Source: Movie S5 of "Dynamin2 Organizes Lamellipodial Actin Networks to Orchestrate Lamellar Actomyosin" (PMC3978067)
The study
The authors study dynamin2, a large GTPase involved in endocytosis that can also bind actin filaments, in cultured human U2-OS osteosarcoma cells. They deplete the cells' own dynamin2 with siRNA, express normal or mutant rat dynamin2 carrying a fluorescent tag, and film living cells.

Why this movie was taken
To compare normal dynamin2 with a mutant at the ventral plasma membrane, the side facing the glass. Both panels show dynamin2-depleted cells in greyscale; brightness is GFP-tagged dynamin2. Left, labelled GFP-WTdyn2: the normal protein. Right, labelled GFP-dyn2-K5E5: five lysines in the stalk are changed to glutamate, a change reported earlier to weaken binding to actin filaments. Imaging is by total internal reflection fluorescence microscopy, which lights only a thin layer next to the glass. One frame was taken every 2 s; playback is 40 times real time. No clock is printed and no scale bar is given.

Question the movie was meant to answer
How is each form of dynamin2 distributed at the ventral membrane, how does its signal behave over time, and do the two forms differ or not?

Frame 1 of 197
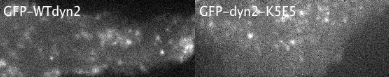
Dynamin2 is a GTPase that cycles between a soluble pool and assemblies on membrane. In other work, it is recruited to clathrin-coated pits largely through its proline-rich tail, which binds SH3-domain proteins. There it forms helical collars around the pit neck and uses GTP hydrolysis to help cut the vesicle free. It also associates with actin-rich structures, and its stalk can bind filaments directly. Here the cells' own dynamin2 has been depleted, so tagged protein should supply most of the function. The comparison asks which assemblies at the ventral membrane need the stalk lysines, and whether those assemblies turn over differently.

Both forms already reach the ventral membrane. Normal dynamin2 occupies compact puncta, probably endocytic sites, but also gathers in broader, irregular patches along the cell margin and in the interior. The largest, at the tip of the cell, is uneven inside and much wider than the neighbouring punctum, so it is probably a cluster of sites or an actin-rich region rather than one pit. Dynamin2-K5E5 shows discrete puncta over a diffuse haze of probably unassembled protein, with no comparable patches along its visible edge. Expression level or adhesion could also explain that contrast, and a single frame cannot reveal lifetimes.

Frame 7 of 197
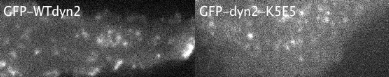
Normal dynamin2 is rapidly reorganising at the cell margin. Within 12 s, the broad patch at the tip dims, a compact focus appears at its outer edge, and that focus brightens and lengthens into a dense crescent following the membrane. A second margin assembly starts as a spot and becomes a short bar. Independent pits would not readily produce such continuous, edge-aligned growth, so dynamin2 is probably joining a remodelling actin network, such as a ruffle or lamellipodial edge. Actin is not labelled, however, and membrane settling into the thin illuminated layer could also raise the signal.

The isolated punctum near the tip fades over the same period, as expected if an endocytic site is losing dynamin2 around scission, though scission itself is not visible.

Dynamin2-K5E5 keeps its brightest puncta in place and builds no comparable margin assembly. It can therefore still form puncta, but 12 s is too short to call them abnormally stable.

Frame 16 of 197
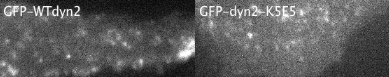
The normal dynamin2 assembly at the tip keeps remodelling rather than simply growing. Over about 12 s the crescent bends into an L shape and shrinks. Within the next 4 s it flares into two bright lobes, which then merge into a broader band reaching the panel border. Loss followed by renewed growth in the same region suggests that dynamin2 is exchanging on a changing scaffold, probably ruffling actin, although membrane moving in and out of the illuminated layer could contribute.

The short bar at the lower margin breaks up, leaving rounder foci at and beside its site, so these margin assemblies last only tens of seconds. Inside the cell, the central cluster thins and a new compact punctum appears, probably an endocytic site recruiting dynamin2.

Dynamin2-K5E5 still builds no margin patch. Its brightest punctum has now stayed in place for about 30 s, while dimmer ones flicker close to the noise. That duration is still compatible with an ordinary clathrin-coated site, so it does not show stalled scission.

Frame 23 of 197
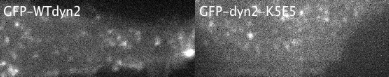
Normal dynamin2 is still redistributing along the margin, now concentrating rather than spreading. Over 14 s the broad tip band thins, its inner arm fades, and most of the remaining signal gathers in one compact focus at the edge, mainly in the last 4 s. The change is probably a ruffling actin scaffold collapsing locally, with dynamin2 lost from one part and retained or recruited in another. Membrane folding could also concentrate the signal.

Along the lower margin, separate foci link into a thin ribbon following the edge, in the region where the earlier bar broke up. Dynamin2 therefore reassembles there, which fits a changing edge network better than isolated pits.

Inside the cell, a punctum near the tip brightens, while another, farther from the tip, appears and begins to dim within seconds, so smaller sites turn over independently.

Dynamin2-K5E5 forms no margin ribbon or focus. Its brightest punctum has persisted for about 44 s, still within the range for ordinary clathrin-coated sites.

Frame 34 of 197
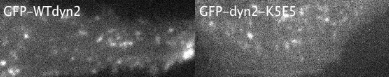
Normal dynamin2 at the tip is spreading again from the compact focus. Over the first 8 s or so, the focus broadens, and dynamin2 then extends along the membrane into a second, adjoining lobe. From about 8 s, a faint streak also forms along the neighbouring lower edge and persists. Meanwhile, the ribbon farther along that margin breaks into dim foci. Dynamin2 is probably following an edge actin network that collapses in one stretch and rebuilds in another, although membrane contact with the glass could change too.

Inside the cell, a small punctum appears near the tip and lasts at least 10 s, while another brightens far from the tip late in the interval. A cluster near the opposite end persists, so not every normal assembly is brief.

Dynamin2-K5E5 still builds no margin assembly. Its brightest punctum has lasted about 66 s. My earlier comparison with clathrin-coat lifetimes was lenient, because dynamin's own burst is usually shorter; a long-lived coat or repeated recruitment is plausible, and one site does not establish delayed turnover.

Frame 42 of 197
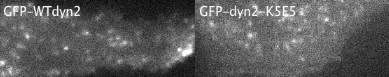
Normal dynamin2 briefly extends along the edge next to the tip, then retracts into a compact patch. Within about 6 s a separate focus appears farther back along the lower edge. A band links it to the tip for a few seconds, and by 14 s both band and focus have largely faded. This is probably a short-lived extension of the edge actin network, though a transient change in membrane contact could look similar. In the last 2 s a compact punctum appears just inside the patch, either a new site or a fragment of it.

Deeper in the cell, an isolated punctum appears and strengthens over about 10 s, while the small one near the tip fades, consistent with endocytic sites at different stages.

Dynamin2-K5E5 still builds no edge band. Its brightest punctum, about 80 s in place, dips by only some 15% in the last two frames, no more than its earlier flickers. Dynamin at this site is therefore held near a steady level, either by a stable assembly or by exchange in which arrival balances loss.

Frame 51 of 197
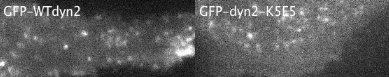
Normal dynamin2 at the tip goes from a confined edge patch to a broad, multi-focus assembly. For the first 10 s the patch mostly holds its place. A diffuse haze then builds behind it, and in the last 4 s or so the edge band lengthens while separate foci brighten farther inward. This inward spread probably reflects dynamin2 joining an actin network that extends or folds back from the edge, as in a ruffle, though more ventral membrane entering the illuminated layer would also raise the haze.

The compact punctum just inside the patch fades within about 12 s, too brief to separate an endocytic burst from a fragment of the patch dispersing. Deeper in the cell, one isolated punctum persists and another brightens and stays, so normal sites vary in lifetime.

The mutant cell begins to push out a thin lobe at its free margin, or to settle one onto the glass. Dynamin2-K5E5 fills it only as a dim haze with no band at its rim, so the missing edge assembly is not simply a motionless edge. Its brightest punctum remains in place and bright at about 100 s.

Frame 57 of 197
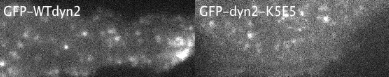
Normal dynamin2 at the tip is sorting into two separate assemblies, a dense edge band and a rounder patch behind it, rather than spreading farther inward. The band draws back from its outermost end within about 6 s and realigns obliquely along the margin. Over the last 4 to 6 s, the scattered inner foci gather into an uneven patch, separated from the band by dimmer membrane. An actin network reorganising into an edge zone and an inner zone, perhaps a ruffle folding back, could produce this, but so could uneven membrane contact. Deeper in the cell, two isolated puncta persist while a focus in the central cluster brightens.

Dynamin2-K5E5 still builds no edge band, even as the mutant cell's thin marginal lobe fills out with faint, even haze. A second punctum brightens over several seconds until it rivals the persistent one, now in place for about 112 s. The mutant can therefore still be recruited to, or concentrated at, discrete sites. Its long-lived punctum does not represent every mutant site, and two normal puncta also outlast this interval.

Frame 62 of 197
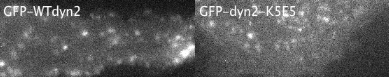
Normal dynamin2 at the tip is shifting back toward the edge: the inner patch thins while the edge band survives. Over the first 4 s the patch loosens into a rough ring with a dimmer centre, then loses much of its signal, leaving one small focus and faint remnants. Meanwhile the band lengthens along the membrane, and a new focus appears beside it on the lower edge, peaks at about 8 s and begins to dim. The two zones therefore turn over independently, probably because the inner actin scaffold disperses while the edge network keeps rebuilding. Lifting of the inner membrane from the glass could also dim the patch.

In the central cluster, the focus that had brightened fades within 10 s, while a nearby isolated punctum persists.

Dynamin2-K5E5 still builds no edge band. Its second bright punctum holds its signal beside the long-lived one, now at about 122 s, so at least two mutant sites keep dynamin far longer than one endocytic burst.

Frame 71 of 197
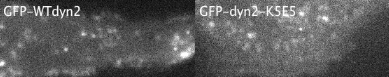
Normal dynamin2 at the tip goes through another cycle of loss and rebuilding. Within 6 s the edge band loses most of its outer arm and shrinks to a compact patch. It refills as a continuous arc over the next 6 s, then loses that arm again by 18 s. The inner half of the band is retained throughout, so dynamin2 probably follows an edge actin network that is stable in one stretch and repeatedly remodelled in the next, although changing membrane contact could contribute.

Behind the band, the inner zone's remaining focus persists for about 16 s before loosening, while a dim loop forms beside it and a compact punctum ends up there. Along the lower margin, separate foci give way to a diffuse ribbon.

Dynamin2-K5E5 still builds no edge band. Its persistent punctum has lasted about 140 s, and other interior puncta remain or brighten, so local recruitment continues without comparable edge remodelling.

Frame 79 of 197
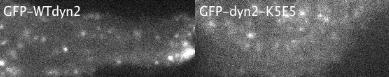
Normal dynamin2 at the tip is building a second dense assembly along the edge while its inner zone empties. Within about 6 s the compact inner punctum and dim loop largely disappear, and a faint focus comes up on the lower edge with a hazy bridge to the band. Over the next 4 s dynamin2 fills this site until it nearly rivals the band. The bridge then thins, leaving a compact focus that shifts slightly away as the band expands outward to the tip. Recruitment at both places while the inner zone fades fits edge actin rebuilding locally, but the frames cannot show that protein moved from one zone to the other, and changing membrane contact remains possible.

Deeper in the cell, the central cluster thins while the isolated punctum persists, so pits and edge assemblies keep different schedules.

Dynamin2-K5E5 still builds no edge assembly. Its long-lived punctum reaches about 156 s, and a smaller neighbour stays steady apart from a dip in the last frame, too brief to count as loss. Several mutant sites are therefore holding dynamin at once.

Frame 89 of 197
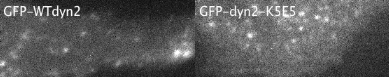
Normal dynamin2 at the tip briefly joins its two edge assemblies and then separates them again. The compact focus advances along the margin toward the band, and a bridge fills between them until one continuous bar forms at about 10 s. By 14 s the bar has split into two dense foci, while the patch behind the band, strongest at about 6 s, fades. The focus moves with its shape largely intact, so its scaffold is probably being carried along by edge actin flow, though loss on one side with recruitment on the other could look the same. Both foci are dimmer at the end, but isolated puncta also blur then, so a slight focus shift may explain part of that loss.

Deeper in the cell, a punctum flares beside the persistent one and weakens within seconds, consistent with a brief endocytic burst.

Dynamin2-K5E5 still builds no edge assembly. Its long-lived punctum reaches about 176 s, and several smaller interior puncta strengthen, so recruitment to discrete sites continues.

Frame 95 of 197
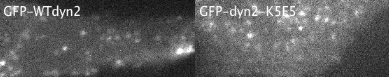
Normal dynamin2 keeps two adjoining assemblies at the tip, but the outer one remodels more. Both foci regain brightness within 4 s, supporting a focus shift as part of their earlier dimming. The outer focus then stretches obliquely along the edge, weakens for several seconds, and by 12 s refills toward the tip and almost rejoins the inner one. The inner focus stays dense throughout, while the small patch behind them fades. This again fits an edge actin network that holds in one stretch and rebuilds in the next.

Deeper in the cell, a row of small puncta emerges over the last 4 s or so. They could be endocytic sites recruiting dynamin2, but their near-simultaneous appearance also suggests that a strip of membrane, with sites already on it, has settled toward the glass.

Dynamin2-K5E5 still builds no edge band. Its long-lived punctum reaches about 188 s; another punctum strengthens near the cell margin while an interior one dims, so discrete mutant sites still vary independently.

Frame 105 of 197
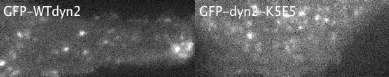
Normal dynamin2 at the tip is keeping its inner focus while the outer one disperses into a broader, ring-like network. The outer focus strengthens for about 4 s, then loses its dense core by 10 s. Over the next few seconds, dimmer arms spread around a less bright centre, and by 20 s a new focus has condensed on the outer arm. The inner focus stays compact throughout, although the surrounding edge is remodelled. This is probably local actin rearrangement, with dynamin2 following a loosening scaffold, though a spreading membrane contact could look similar.

Deeper in the cell, the row of small puncta blurs together and fades within about 10 s. Its nearly collective loss favours my earlier suggestion of a membrane strip briefly approaching the glass. Separately, one isolated punctum brightens and persists, and another flares late, probably endocytic sites.

Dynamin2-K5E5 still builds no edge assembly. Its long-lived punctum reaches about 208 s, while an interior neighbour dims substantially, so mutant sites still lose signal independently.

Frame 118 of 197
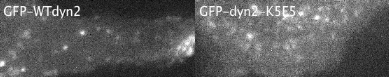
Normal dynamin2 at the tip condenses on the outer side, then fans out into several foci along the margin. The ring-like network fills there within about 8 s into a dense mass that reaches the panel border. By 18 s this mass has opened into separate lobes, and over the next 8 s they spread along the margin as a wedge of foci. The inner focus persists for about 22 s but breaks into dimmer spots in the last 4 s, so the stretch that seemed stable was only slower to remodel. Dynamin2 is probably following actin that rebuilds toward the outer side. Whether the cell edge also advances cannot be told, because the very tip lies beyond the imaged area and the visible lower margin does not move outward. A change in membrane contact could contribute.

Deeper in the cell, two isolated puncta persist while another fades and a small one appears, so individual sites keep their own schedules.

Dynamin2-K5E5 still builds no edge assembly as the mutant cell's thin marginal lobe disappears. Its long-lived punctum reaches about 234 s, while one near the cell margin dims late, possibly only a fluctuation.

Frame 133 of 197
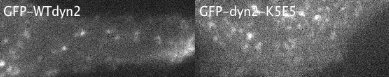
Normal dynamin2 at the tip draws into bands parallel to the edge, breaks into foci, then disperses into haze. Within 6 s the wedge becomes two bands, and by about 12 s these have split into an upper and a lower pair, each with a focus at the edge and one behind it. The upper pair loosens within about 4 s. The lower edge strip and the focus behind it last to about 24 s, then lose their dense cores, leaving a haze that tapers back along the lower margin. Neighbouring stretches therefore keep dynamin2 for different times, probably because the actin beneath them disassembles or spreads at different moments. A slight focus shift may add to the dimming, but interior puncta stay discrete.

Between the tip and the central cell, several small puncta strengthen, some already faintly present, and most remain at 30 s. They outlast the earlier transient row, making separate endocytic sites more likely here.

Dynamin2-K5E5 still builds no edge assembly. Its puncta blur together in a single frame at about 20 s and return in place, indicating defocus rather than disassembly. The long-lived one reaches about 264 s.

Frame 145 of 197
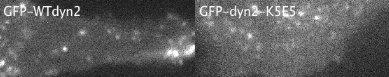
Normal dynamin2 at the tip condenses again, from the diffuse band into separate dense assemblies. Within 4 to 8 s foci emerge at the edge, just inside it and farther back near the lower margin. The edge focus lengthens along the membrane and thickens, and the rear one becomes a tight pair that brightens through 24 s. The focus just inside the edge stays bright from about 8 to 18 s and is largely gone by 20 s, leaving dim arms. Such fast recovery suggests the earlier haze marked a loosened scaffold more than a lost one. Dynamin2 is probably gathering on locally rebuilding actin, though membrane folding could also concentrate it.

Deeper in the cell, one isolated punctum brightens while another dims slightly, and most of the small puncta between tip and centre persist, supporting separate endocytic sites.

Dynamin2-K5E5 still builds no edge assembly. A second mutant punctum, bright since the first frame, fades into the haze over about 20 s, while the long-lived one, now at about 288 s, and a close neighbour stay bright. That selective loss is real turnover rather than defocus: a mutant site can hold dynamin for over four minutes and still release it.

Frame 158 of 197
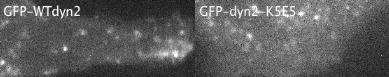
Normal dynamin2 at the tip first keeps reshuffling at full strength, then drains from the edge while foci farther back remain. The outermost focus shrinks within 8 s while the rear pair stays dense, and a focus behind the edge flares for only a few seconds. By about 12 s dynamin2 refills the outer edge as a dense oblique bar, with a small focus between it and the rear pair. Total signal at the tip stays high to about 20 s. The bar then thins to a streak and by 26 s is only haze, as the membrane edge draws back slightly; the rear pair spreads into a dim bar beside one compact focus. Dynamin2 is probably released as edge actin disassembles during a small retraction. Membrane lifting from the glass could contribute, but a general focus change is unlikely because an isolated interior punctum stays sharp and bright.

Several small puncta between the centre and tip brighten over the last 8 to 10 s, probably endocytic sites recruiting dynamin2 as the edge assembly fades.

Dynamin2-K5E5 still shows neither edge recruitment nor edge remodelling. Its long-lived punctum reaches about 314 s, and two others near the cell's interior also persist throughout this interval.

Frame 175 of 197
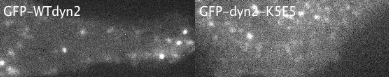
Normal dynamin2 at the tip is being sorted from a hazy, joined assembly into discrete compact foci as the tip draws back. Within 6 s a dense focus forms from the rear bar while smaller ones appear along the edge. Those edge foci dissolve by 12 s, and others form and fade there until a compact one stands out over the last few seconds. The rear focus persists from 6 s and drifts away from the tip, dimming briefly on the way, while an isolated interior punctum stays put. Retrograde flow of the edge actin network could carry its scaffold inward, although actin is unlabelled and retraction of the membrane itself could move it just as well.

Separately, a dim punctum on the opposite side of the tip brightens over about 14 s and persists, while another between tip and centre loses about half its signal. These could be endocytic sites, but the brightening one may belong to the tip network.

Dynamin2-K5E5 still builds no edge assembly. Its long-lived punctum reaches about 348 s without such drift, and dynamin2-K5E5 returns to the site that had faded earlier. That recovery points to repeated recruitment at a lasting membrane site rather than one immobile clump.

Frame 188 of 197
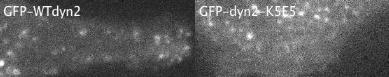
Normal dynamin2 at the tip is being redistributed from a few dense foci into many dimmer ones. The middle focus disperses within about 8 s, and the upper-edge focus holds for about 8 s before weakening and breaking into faint pieces by 26 s. A new edge focus peaks at about 12 s and then loosens. The rear focus fluctuates but lasts to about 20 s before losing roughly half its signal. It stops drifting inward after about 10 s and moves back toward the tip, so any retrograde flow was not sustained. Farther back, a small patch fills as these fade, so local recruitment continues. Dynamin2 is probably following actin that disassembles in one place and rebuilds nearby, though changing membrane contact could contribute.

Deeper in the cell, the isolated punctum that had lasted almost five minutes elongates at about 18 s and splits. Its brighter part moves away over about 6 s and then vanishes, leaving a dim spot at the original place. A carrier pinching off with dynamin2 still attached could look like this, but so could a tubule or a neighbouring site, and scission itself is not visible.

Dynamin2-K5E5 still builds no edge assembly, and its long-lived punctum reaches about 374 s in place.

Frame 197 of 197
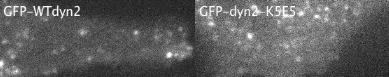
Normal dynamin2 at the tip suddenly concentrates again in one dense assembly. Within 2 s a bright doublet appears at the lower margin, beside a previously dim focus. By 4 to 6 s it is a single compact body, which lasts to the end, moving toward the tip in the last 8 s or so and shrinking slightly. An onset this abrupt suggests very fast recruitment, or a preassembled structure reaching the illuminated layer. Its outward movement argues against simple retrograde flow; actin-driven transport or edge protrusion is possible. Dimmer foci beside it link into a short-lived loop while the upper inner ones fade.

The remnant of the split interior punctum brightens slightly for a few seconds but ends at about a third of its former level, so that site has mostly lost its dynamin2. The other long-lived interior punctum stays bright.

Dynamin2-K5E5 ends without an edge assembly, its long-lived punctum in place for about 392 s. Loss of actin binding could explain the missing edge assemblies, but one cell per form cannot exclude differences in expression, adhesion or edge activity.

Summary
Dynamin2 exchanges between a soluble pool and membrane assemblies, including endocytic sites and, in other work, actin-rich structures. Normal dynamin2 formed discrete puncta and larger assemblies at the cell tip. The tip assembly grew into a dense crescent within 12 s, then repeatedly spread, split and condensed over seconds to tens of seconds. It held two dense foci at about 156 s, loosened to haze by 264 s, recondensed by 288 s, drained as the tip drew back after about 310 s, and regained one compact body by the end. The broad central cluster thinned early into scattered puncta. Some puncta flared for seconds; two interior ones lasted about five minutes, and one of these finally split and mostly vanished. Dynamin2-K5E5 formed puncta over a diffuse haze. Some flickered, one faded after more than four minutes and later returned, and at least two stayed for all 392 s. It built no visible edge assembly, even when the mutant cell extended a thin lobe at about 85 to 220 s. Normal dynamin2 probably follows remodelling edge actin, though actin was unlabelled and changing membrane contact could contribute.

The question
For puncta, the movie shows no clear difference. Interior puncta are similarly dense (2.1 normal and 2.5 mutant per 1000 pixels), tracked ones have similar median durations (16 and 19 s), and in both cells roughly a tenth outlast two minutes. Reduced actin binding therefore does not prevent recruitment to, or loss from, discrete ventral sites. The mutant's persistent puncta (frames 1–197) are not evidence of stalling, because normal foci opposite the tip also persist (frames 1, 42, 79, 133 and 197). The visible difference is at the edge, where normal dynamin2 forms remodelling assemblies (frames 7, 42, 79, 133 and 197) and the mutant forms none. Related movies from the study agree in part: normal dynamin2 lines a protruding edge, while the mutant shows no rim, but α-actinin at that mutant edge is also weak. One cropped cell per form, with unknown expression and edge activity, cannot establish the cause. These durations depend on the detection threshold and are not true endocytic lifetimes.

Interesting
1. Normal dynamin2 repeatedly rebuilds at the same tip. The tip may be a lasting site of actin assembly or adhesion turnover. Confidence is high for the recurrence, low for the cause. Image it with labelled actin, cortactin and paxillin, plus a membrane marker to correct for contact, then inhibit Arp2/3.

2. Both forms have puncta that outlast a typical endocytic dynamin burst, and one mutant site lost and regained its dynamin. Long-lived flat clathrin lattices are abundant in U2-OS cells on uncoated dishes (PMC10225744), so these could be lattices with repeated recruitment that does not need the stalk lysines. Confidence is high for persistence, low for identity. Co-image clathrin, use a pH-sensitive cargo to detect scission, and measure exchange by photobleaching.

3. A normal rear focus drifts inward from about 320 s to 358 s, then reverses; the late compact body also moves toward the tip. Actin flow may carry scaffolds, with its direction changing locally, but the tip was drawing back during the drift. Confidence is low, because retraction, or loss with nearby recruitment, can mimic flow. Track single dynamin2 molecules alongside actin speckles, and block myosin II.

